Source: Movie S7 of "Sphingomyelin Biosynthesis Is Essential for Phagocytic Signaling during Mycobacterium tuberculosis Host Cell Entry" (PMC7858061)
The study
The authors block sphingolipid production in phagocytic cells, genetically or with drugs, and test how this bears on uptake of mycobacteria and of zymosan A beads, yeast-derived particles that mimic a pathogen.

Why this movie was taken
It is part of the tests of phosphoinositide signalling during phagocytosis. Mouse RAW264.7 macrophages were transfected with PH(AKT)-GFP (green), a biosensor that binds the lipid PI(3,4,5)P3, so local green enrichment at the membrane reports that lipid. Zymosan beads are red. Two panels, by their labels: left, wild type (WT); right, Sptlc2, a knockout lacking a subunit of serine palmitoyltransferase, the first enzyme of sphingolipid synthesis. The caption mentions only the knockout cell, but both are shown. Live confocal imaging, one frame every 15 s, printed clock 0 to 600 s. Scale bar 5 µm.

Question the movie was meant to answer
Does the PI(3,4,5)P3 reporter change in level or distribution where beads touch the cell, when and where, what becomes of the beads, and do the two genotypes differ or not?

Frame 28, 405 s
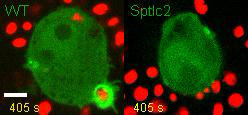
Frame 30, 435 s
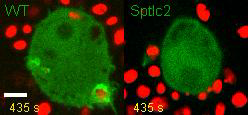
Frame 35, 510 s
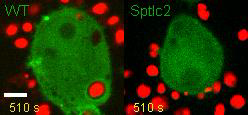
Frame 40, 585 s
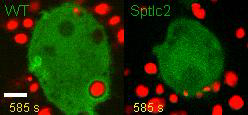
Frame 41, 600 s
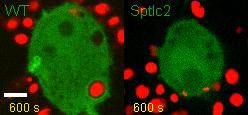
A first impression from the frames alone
PI(3,4,5)P3 reporter returns around a bead that already looks internalised. Seen: the PH(AKT)-GFP rim around the bead fades to faint by 510 s, returns as a near-continuous ring at 525 to 555 s, and is almost gone by 600 s. The bead stays sharp and similar in size, so loss or gain of focus is a poor explanation. In the faint phase the remaining rim is strongest on the side facing the plasma membrane. Established: this lipid normally falls after closure and stays low. Inference: this could be a new PI3-kinase pulse on a sealed phagosome, transient reopening, or a cup that never closed above or below the plane. The sensor also binds PI(3,4)P2, so the second rise may not be the same lipid as the first.

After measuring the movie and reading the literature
Signal around a swallowed particle relights once
In one normal macrophage, the membrane signal around one yeast-derived particle that looked swallowed faded, was back as a complete ring in the next image 15 seconds later, and faded again over about a minute; why it returned, and whether the particle was truly sealed inside, could not be tested.

What cannot be tested comes first. There is one enclosed bead in one wild-type cell, imaged in one plane, and no other movie with this reporter. Whether the bead was sealed, which lipid returned and why are all open.

A macrophage swallowing a particle briefly makes PI(3,4,5)P3 on the enclosing membrane. Here the reporter comes back once. Relative to cytosol, the rim around the bead falls to 1.24 at 510 s, climbs to about 1.6 at 525-540 s in all eight sectors, and sinks to 1.15 by 600 s; bead thresholds do not matter. With bead area at 156-158 pixels the rim reads 1.30, 1.58, 1.29 and 1.14 at 495, 540, 585 and 600 s, while cytosol and the same measure around a nucleolus and a vacuole stay flat. A simple focus change therefore fails.

Several measurements weaken the story. The first fade is partly the bead rising into the plane until about 495 s. During the second phase the bead shifts a few pixels and its outline changes, so a tilting bead with a patchy lipid coat is not excluded. The one well-tracked enclosed bead elsewhere, with a Rac/Cdc42 reporter, pulsed once only.

The first reader did not mention the neighbour. Right beneath, the cell is closing a cup on a second bead, and its brightness follows the ring (r = 0.88, eight frames). But the cup was already bright while the ring was still fading, it is cut by the frame edge, and this is one pair. Coincidence is seen; coupling is a guess.

The source paper shows part of this. Its Fig. 5F 'Internalization' panel is, by eye, the relit phase near 525 s and 'End' is near 600 s. The trough is not among the panels, and the five-stage plot declines after engulfment. No second rise is mentioned in the passages read. The genotype conclusion does not rest on it.

The nearest known result is in zebrafish neutrophils, where PHAkt-eGFP fades and re-recruits on about 12% of phagosomes, attributed to reopening of unsealed ones. RAW cells eating IgG-zymosan gave no second wave in the passages read. A macrophage paper on late phagosomal PI3K could not be opened and might already cover this cell type.

What is left is one well-measured example, in a macrophage line with zymosan, of a known kind of event. Volume imaging with an outside-only dye, scoring beads with and without a neighbouring cup, would decide the cause.

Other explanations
1) Movement or rotation brings a patchy lipid cap or another section into the plane (about 13%). For: z movement before 495 s, lateral shift during the pulse, eccentricity change, area 170 to 162 across the rise. Against: the same areas give very different rims; control structures are flat. Would need a z-stack; not available.
2) Ruffle or second cup passing through the plane around the bead (about 5%). For: the cup is adjacent and concurrent. Against: a smooth ring concentric with the bead, also on the cytoplasmic side.
3) Bleaching, display scaling or compression (about 2%). Against: flat cytosol and dark-structure controls.
4) Cup never closed above or below the plane: compatible with the best explanation, untested.
5) Second phase is PI(3,4)P2: compatible, untested. That the sensor also binds PI(3,4)P2 is stated in PMC3143135 and PMC12444860.

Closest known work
PMC12444860 (opened), nearest known: Muir et al. 2025, zebrafish neutrophils. PHAkt-eGFP fades and re-recruits in pulses on about 12% of phagosomes, including M. abscessus and 1 um beads; PI3K-gamma dependent; attributed to reopening of unsealed phagosomes, reopening seen in 27/138. Same: fade, then return of the reporter around an apparently internal particle. Differs: neutrophils in vivo, not a mouse macrophage line; bacteria and small beads, not zymosan; first pulse in their example at 13 min, here about 15 s after the trough; no link to a neighbouring cup in the passages read. Left as new: one example in a macrophage line with zymosan, and its coincidence with a neighbouring cup.
PMC3143135 (opened): RAW macrophages, IgG-zymosan, PH-Akt-GFP in 3D; IL-4 prolongs the signal, 19% of phagosomes positive without it. No second wave in the passages read.
PMC2995177 (Bohdanowicz 2010, class I PI3K and phagosome propulsion): could not be opened; from memory it may already report late PI(3,4,5)P3 on sealed macrophage phagosomes, which would remove the cell-type novelty. Untested.
PMC3260314 (abstract only): two waves of phagosomal PI(3)P, C. elegans; different lipid.
PMC5897098 (abstract only): unsealed Candida phagosomes hold PI(3,4,5)P3.

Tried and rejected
Focus loss as the whole cause (matched bead areas). Whole-cell brightness change (flat cytosol; plasma membrane bands do not rise). Cell-wide synchronous pulse: upper-left spot and left patch correlate only 0.32 and 0.40 with the rim. Outward movement as proof of reopening: about 2 px and no visible opening, so not claimed. A strong coupling claim for the second cup: lowered, because the cup was bright at 495-510 s while the rim fell. S2 and S6 bead traces as controls: tracking unreliable. The first reader's statement that the 510 s rim is strongest toward the plasma membrane holds: right and lower sectors 1.17-1.42 against 1.01-1.11 at upper left and top.

